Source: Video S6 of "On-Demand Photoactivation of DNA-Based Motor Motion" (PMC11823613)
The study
A cell-free system. The motors are 5 µm silica beads coated with DNA "legs" that can bind RNA "fuel" on a gold-coated glass chip; the enzyme RNase H cuts RNA only when it is paired with DNA. The fuel is first covered by a photocleavable RNA blocking strand, which a patterned 375 nm UV laser can remove.

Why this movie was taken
UV was used to draw a track with a low-fuel-density part and a high-fuel-density part near a motor. Three stacked panels: brightfield (top, the round object is the bead), Cy3 fluorescence (middle, red), merge (bottom). Cy3 is on the RNA fuel and is quenched while the blocker is bound, so red marks exposed fuel; it can dim when fuel is cut, and also by photobleaching. 100x objective, images every 10 s for 30 min; printed clock is min:s. A scale bar is drawn, but its length is not stated for this movie.

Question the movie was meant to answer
How does a motor placed near fuel of two different densities move over time, and what happens to the Cy3 signal of the track?

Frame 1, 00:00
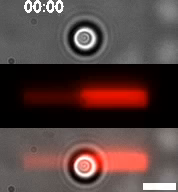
The system is a synthetic burnt-bridge motor: a 5 µm silica bead whose many DNA legs pair with RNA fuel on the gold chip. RNase H cuts the RNA strand of each DNA–RNA duplex, freeing that leg to bind intact fuel nearby. In related motors, repeated binding and cutting makes the bead roll away from spent surface, because new bonds form mainly where uncut fuel remains. Here, fuel is available only where UV has broken the photocleavable blocker, so light sets both the track's shape and its fuel density.

At time zero the track is written and the motor is at the choice point. Cy3 is strong along one segment, weak along the other and almost absent outside, consistent with high, low and very little exposed fuel. The bead sits at the junction, slightly toward one long edge of the track, so its legs can probably sample both densities. The test is whether denser fuel, offering more bonds, biases its direction, and whether Cy3 falls along its path.

One frame cannot show whether the legs are already bound or RNase H is cutting. Cy3 is slightly weaker at the dense segment's corner near the bead, which could reflect early cutting, uneven unblocking or the bead's optical effect.

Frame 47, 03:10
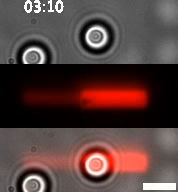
The motor has started to move into the dense-fuel segment, as expected if its legs form more bonds where more RNA is exposed. It has advanced about a third of the bead's width. It stayed near the junction for the first 30 s, shifted sideways toward the track's midline, then moved inward unevenly, with little progress from 02:00 to 02:30. Stalls like this probably reflect waiting for RNase H to release enough old bonds.

A small Cy3-poor notch has deepened at the dense segment's corner, where the bead first sat, and persists behind the bead. This favours local fuel cutting over the optical effect raised earlier. Simple bleaching fits poorly, since Cy3 elsewhere in the dense segment holds or slightly brightens, perhaps as cleaved blocker fragments keep leaving.

A second bead enters beside the sparse segment, moving farther in 40 s than the motor did in three minutes. It is mostly over blocked fuel, so it is probably diffusing with few or no bonds.

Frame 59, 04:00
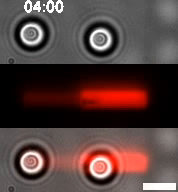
The motor keeps working its way into the dense fuel, and it now leaves a spent trail, which is the burnt-bridge mechanism made visible. The Cy3-poor notch has lengthened into a narrow line running from the junction to beneath the bead. The trail is much thinner than the bead, as expected if only legs near the sphere's contact patch reach the chip, so local RNase H cutting fits better than bleaching or shadowing.

The motor again moves unevenly: it creeps forward until 03:30, makes almost no forward progress until 03:50, then steps ahead while drifting back off the track's midline. Turnover of many bonds probably sets this pace.

The second bead travels about five times farther and settles onto the far end of the sparse segment. Its wandering path still suggests weak or no binding. Its last step is shorter, perhaps because legs are catching exposed fuel, but one step could be chance, and no Cy3-poor trail has appeared there.

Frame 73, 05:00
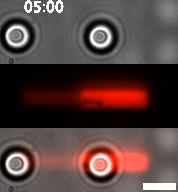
The motor is still held by its bonds while it works through the fuel beneath it, so this minute brings local burning but no net advance. It edges deeper by less than a tenth of its width until 04:20, pauses, then slips back by 05:00 as it drifts toward the track's midline. Legs may be pulling it sideways toward a broader reserve of uncut fuel, though thermal rocking on a changing set of bonds could give steps this small.

The Cy3-poor line now ends in a small extra patch at, and slightly ahead of, the bead's centre, about where the motor reached before retreating. A scar outlasting that excursion fits RNase H cutting at the contact patch, although the overlying bead may distort its shape.

The second bead was not caught, contrary to the earlier hint: it swings back and forth across the sparse segment's end, then slides off onto blocked fuel, leaving no visible trail. Its free wandering fits diffusion with few or no lasting bonds.

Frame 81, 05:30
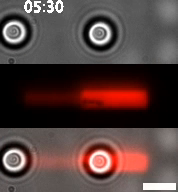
The motor has probably shifted its hold sideways, away from the fuel it has spent and onto intact fuel, without getting deeper into the dense segment. It edges forward until 05:20, then falls back by 05:30, ending no farther in than at 05:00, while drifting about a tenth of its width across the track. Its centre now lies almost on the midline, clearly to one side of the Cy3-poor line. Moving off burnt ground fits legs rebinding where RNA remains, but a loosely held bead rocking thermally could also shift this far.

The Cy3 line and its end patch look unchanged, and no new dark spot marks the motor's new position. That does not show RNase H is idle there, because the Cy3 image in this file is barely redrawn after 05:00. The scar was already drawn at 05:00 and the bead is now moving off it, so this interval does not test shadowing.

The second bead wanders a little farther beyond the sparse end, still consistent with weak or no binding.

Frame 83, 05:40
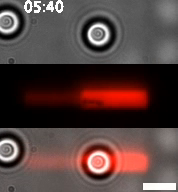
The motor is still tethered but not advancing: it slips back toward the junction by roughly a twentieth of its width, with only a tiny sideways shift back toward the edge where it started. That sideways step is too small to say whether the 05:30 move was a commitment to fresh fuel or rocking on a changing set of leg–fuel bonds. A brief pull from legs rebinding uncut RNA behind it is also possible, and one small step cannot separate these.

The second bead moves about eight times farther in the same 10 s, over blocked fuel beyond the end of the sparse segment. That contrast supports bonds restraining the motor while its neighbour diffuses with few or none.

The Cy3-poor line and its end patch show no visible change. Fuel cutting over 10 s may be too slight to detect, and the Cy3 image is hardly redrawn here, so this does not show that RNase H has stopped.

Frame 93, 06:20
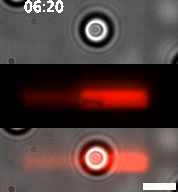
The motor now seems to be migrating sideways off its spent ground, with its legs probably rebinding uncut RNA across the dense segment. At each 10 s step it shifts the same way, about an eighth of its width in total. It also slips slightly back toward the junction, so it gains no depth. Its centre is now clearly past the midline, with the Cy3-poor line well to the other side. This steady run fits bond turnover better than rocking, though four small steps could still be chance.

The old scar stays put, as expected for cut fuel. No distinct new dark trail is drawn along the sideways route, but the Cy3 image is hardly redrawn between 05:00 and 06:20, so cutting there could already be under way.

The second bead travels several times farther and nearly leaves view. The sparse end it crossed still holds its Cy3, supporting little or no lasting engagement. A third bead enters beyond the dense end, over blocked fuel.

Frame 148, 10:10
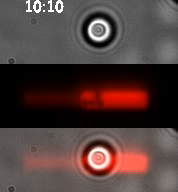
The motor has now burned a path across the dense segment. A Cy3-poor gap is visible by 06:40, running from the old scar's end toward the far edge, along the sideways route the bead had just taken; it nearly spans the segment by 08:20 and is somewhat darker by 10:10. Legs were evidently binding and RNase H was cutting along the way. The old scar, which the motor no longer visits, hardly deepens meanwhile.

The bead's centre nearly reaches the track's edge by 07:00, swings back almost to the midline by 07:50, then returns to the same edge by 08:40 and stays close to it. Blocked fuel beyond probably offers few bonds, so the light-written boundary may confine it. It creeps deeper by about a tenth of its width, then slips partly back after 09:20, perhaps rocking between the spent gap and fresh fuel ahead.

The gap isolates a largely uncut island by the junction. Slight dimming elsewhere on the track fits photobleaching, but such a sharp gap does not. The third bead wanders freely beyond the dense end.

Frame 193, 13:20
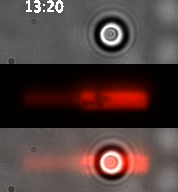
The motor has broken out of its sideways detour and is moving deeper into the dense segment. The spent gap behind it now offers few new bonds, so rebinding probably favours the uncut RNA ahead. After slipping slightly toward the junction and the track's edge by 10:40, it recovers and advances between 11:00 and 11:50. It gains little until about 12:20, creeps on, then jumps about a tenth of its width in the last 10 s. It gains over a third of its width overall and returns to the midline. This advance, larger than the earlier rocking, suggests a run of successful rebinding. The jump may mark many old bonds releasing together, though the frames cannot show that.

By 13:20 a Cy3-poor prong extends from the gap along this route, ending just short of the bead's centre. It covers ground the motor occupied over roughly the last two minutes, so RNase H is cutting within about that time of contact. The island and the sparse segment are not visibly burned further, so the motor has not gone back to them. The third bead has left view.

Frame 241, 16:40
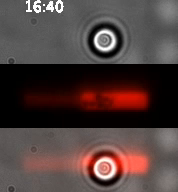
The motor has lost its forward run and turned back on itself, so burning fuel behind it does not by itself keep it heading deeper. It creeps slightly farther in until 13:50, then makes its largest sideways shift by 14:20, crossing the midline toward the edge where it started. It keeps drifting that way until 15:30 while slipping toward the junction by about a fifth of its width, then rocks across the track with little further retreat.

The Cy3-poor prong has become a broader hook, curving along roughly this turn. Its deep end persists after the bead's centre has backed away, so RNase H cutting explains it better than bead distortion. Legs probably found uncut RNA toward the starting edge and bent the path. The motor now sits largely over spent ground, where fewer bonds could allow rocking, while intact dense fuel still lies ahead.

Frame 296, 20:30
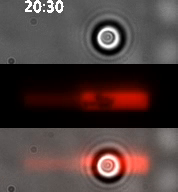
The motor has probably regained a hold near the boundary between spent and intact dense fuel, but it is not using that hold to advance. It slips farther toward its starting edge by 17:10 and stays close to that edge until 17:30. Then it jumps by about a sixth of its width in 10 s, its largest step so far, deeper and back toward the midline, and shifts a little more sideways by 18:20. A related protein-based burnt-bridge motor also moves in bursts between long dwells (PMC10891099). The motor then barely moves for two minutes, just short of the midline on its starting side and about a tenth of its width deeper than at 16:40. The quieting of the earlier rocking suggests more leg–fuel bonds, although nonspecific sticking to the chip would look similar.

The Cy3-poor hook has filled in to a broader, darker patch under the bead, while its border with the intact dense fuel hardly moves and the unvisited first scar keeps its level. RNase H is therefore probably clearing leftover RNA within the hook rather than opening new track. The uncut island persists. Slight dimming of the sparse segment, with no motor on it, fits photobleaching.

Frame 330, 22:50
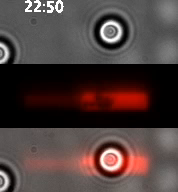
The motor has left its hold on the spent patch and moved to little-cut fuel at its border, supporting temporary leg–fuel bonds over the lasting nonspecific sticking considered at 20:30. It barely moves until 21:20, shifts slightly across the track by 21:40, pauses, then edges deeper by 22:20 and keeps going sideways to 22:50. It crosses the midline, gaining about a fifth of its width toward the edge opposite its start and less than a tenth in depth. The centre now lies beside the patch, over fuel that still holds most of its Cy3, so rebinding at that border probably pulled it across, though thermal drift after bonds released could also contribute.

The Cy3-poor patch hardly changes and no dark spot marks the new position. The Cy3 image is little redrawn after 21:40, before most of this move, so cutting there cannot yet be judged.

A bead enters near the sparse segment's far end, over blocked fuel, and moves several times farther than the motor between 22:20 and 22:50, consistent with few bonds.

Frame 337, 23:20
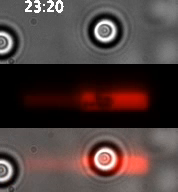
The motor has lost its footing on the intact fuel and rolled or slid back toward the junction, so the 22:50 move gave no lasting advance. Its retreat speeds up: barely any until 23:00, then larger steps to 23:10 and 23:20, about a sixth of its width in all, with almost no sideways shift. A quickening slip like this probably means RNase H cut the leading bonds faster than legs could replace them, leaving remaining bonds or thermal motion to carry the bead back, though three steps could be chance.

The Cy3-poor patch now reaches farther toward the edge opposite the start, eating into the corner of dense fuel close to where the motor's centre rested at 22:50. The motor held that corner only from about 22:20 to 23:10, so RNase H probably cut it within about a minute of contact, as the slip would require.

The second bead swings back and forth beyond the sparse end over blocked fuel, with a last step about four times the motor's, so the motor is probably still partly tethered.

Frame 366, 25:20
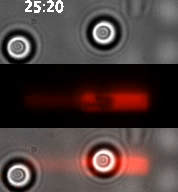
The motor has stopped slipping and is held over its own spent ground, so the quickening retreat at 23:20 did not continue and may have been chance. It makes only small back-and-forth steps throughout and gains no depth. A slight sideways shift at 25:00 is no larger than these, because the track itself drifts in view at the same time. Its centre lies over the Cy3-poor patch, about a quarter of its width short of intact dense fuel. Because only legs near the sphere's contact patch reach the chip, few can probably sample that fuel; leftover RNA in the patch or nonspecific sticking could be holding it.

The patch's border hardly moves, but Cy3 under the motor falls slightly further, while the first scar, long abandoned, keeps its level. That favours legs still binding leftover RNA and RNase H still cutting it. The unvisited sparse segment dims slightly, consistent with photobleaching.

One bead beyond the sparse end wanders out of view while another enters, reaching the sparse segment's end by 25:20. The newcomer moves several times farther than the motor from 25:00, so it is probably little bound.

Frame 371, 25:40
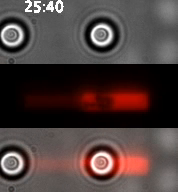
The motor is loosely tethered over spent ground rather than firmly stuck. It first drifts slightly away from the track's midline by 25:30, then moves about a tenth of its width by 25:40, back past its 25:20 position toward the midline and toward the junction. That jump after near-stillness weakens the lasting nonspecific sticking considered at 25:20, and probably means a few bonds let go. The motor's centre now lies nearer the uncut island than the intact dense fuel ahead, so legs may be catching RNA there, but thermal rocking on few bonds explains one step equally well.

The second bead moves away from the sparse segment's end over blocked fuel, travelling over four times farther than the motor in net terms. It crosses the track's axis in the opposite direction, which argues against shared flow or stage drift. Its last step is only about twice the motor's, consistent with the motor being weakly held.

The Cy3-poor patch and island do not change visibly, so no new cutting shows.

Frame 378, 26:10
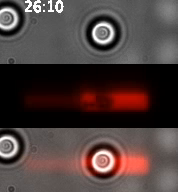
The motor is still loosely held over spent ground. It reverses its last slip rather than committing to either fuel border. It stays almost still until 25:50, then moves in two similar steps away from the track's midline, toward the edge opposite its start, and slightly deeper, by less than a tenth of its width in all. This takes its centre away from the uncut island, weakening the 25:40 idea that legs were catching RNA there. Rocking on a few changing bonds is the likelier reading, because its centre remains well short of the intact dense fuel.

The second bead travels about seven times farther, off the sparse segment's end onto blocked fuel. It heads toward the same side as the motor in steady steps, so weak flow pushing both beads is possible, though it moves while the motor rests. The track stays fixed, ruling out stage drift.

The Cy3-poor patch and its borders show no clear change, so no new cutting is visible.

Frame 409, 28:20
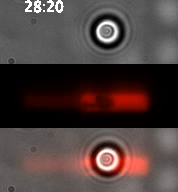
The motor is stepping back toward intact dense fuel, probably as a few leg–fuel bonds exchange. It first drifts about a tenth of its width toward the track's midline by 26:50 and rests until 27:10. It then makes its largest move by 27:20, back across the track and deeper, pauses to 28:10, and jumps forward again by 28:20. The net gain is a little over a tenth of its width in depth and less toward the edge opposite its start. Its centre still lies over spent ground but nearer the uncut border, so more legs may now reach RNA there. Thermal rocking could also give these steps.

The second bead leaves view by 27:30. It moved toward one side early on while the motor drifted to the other, which argues against the shared flow raised at 26:10.

The Cy3-poor patch's border with the dense fuel stays essentially where it was, as expected while the motor's contact point remains short of it. The uncut island persists.

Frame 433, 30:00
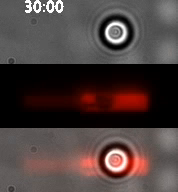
The motor has moved off its spent ground onto intact dense fuel, most likely because legs reaching across the border rebound uncut RNA. It holds still until 28:30, advances in a steady run to 29:10, pauses, shifts toward the track's midline by 29:40 and then advances again. It gains about a quarter of its width, and its centre now lies just past the uncut border, deeper than at any earlier time. A run in one direction fits bond turnover better than rocking, but the earlier retreats show that such runs can reverse.

Fresh cutting shows along this run. Between 28:20 and 30:00 Cy3 falls sharply in the strip the motor crossed, and the border moves deeper on that side, which straightens the front of the patch.

Over 30 minutes the motor has burned only a short, winding area of dense fuel. The sparse segment shows just gradual dimming, consistent with bleaching. This suggests weak forward persistence, and is compatible with a preference for dense fuel, though one motor cannot establish that.

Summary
The system is a light-gated burnt-bridge motor. DNA legs on a silica bead pair with exposed RNA fuel, and RNase H cuts the paired RNA, which frees legs to bind elsewhere. At 00:00 the bead sits at the density junction, with its centre just inside the dense segment's corner. By 05:30 it has moved deeper into dense fuel, leaving a narrow Cy3-poor line. It then migrates sideways; a gap along that route is visible by 06:40 and nearly spans the segment by 08:20. It advances again by 13:20, turns back by 16:40, jumps deeper at 17:40, slips at 23:20 and stays over spent ground until about 28:20. By 30:00 its centre lies just beyond the uncut border, its deepest point. Net travel is about one bead width, along a winding path several times longer. The Cy3 track itself drifts sideways by roughly an eighth of a bead width over the movie, so small sideways shifts are less certain than depth changes and the scars fixed within the track.

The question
The movie answers this partly. The motor moves into and stays in the dense fuel, with stalls, sideways excursions and retreats rather than a steady run. Cy3 falls sharply where it has been: compare the line at 05:30, the hook at 16:40 and the patch at 25:20 and 30:00, with a largely uncut island persisting beside them. That pattern fits local RNase H cutting. Unvisited parts of both segments also dim, by about a third or more, which fits photobleaching; bead-free areas dim in the study's other UV-exposed movies too. The sparse segment gains no trail. Density preference is not established: this is one motor, it began slightly inside the dense side, and once there it was seldom offered a choice.

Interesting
First, cutting is quick to start but slow to finish. Ground the motor reached within the last 20 s has already lost about a quarter of its Cy3, and ground it has used for many minutes loses over half. I am moderately sure: blur spreads the loss, and the file fully redraws Cy3 only about every 100 s, so apparent delays between contact and cutting should not be trusted. Test: use uncompressed images, TIRF at the contact and graded RNase H.

Second, the motor returns to spent ground and lingers (16:40–28:20). Cy3 under it keeps falling there, while the abandoned first line stays nearly constant relative to intact fuel. This suggests that incomplete cutting leaves RNA that legs can still grip, weakening forward persistence. The return is clear; the cause is probable, and some nonspecific sticking is not excluded. A model of burnt-bridge motors likewise stalls when no steep fuel gradient forms (PMC9228586). Test: track many motors, with cleavage-resistant fuel, legless beads and different enzyme levels.

Third, a passing bead crossed the end of the sparse segment around 04:00–05:00 without being caught or leaving a trail. Capture may need a threshold number of simultaneous bonds. I am unsure, because that bead may lack working legs or ride higher. Test: measure capture and escape of verified motors across graded UV doses.

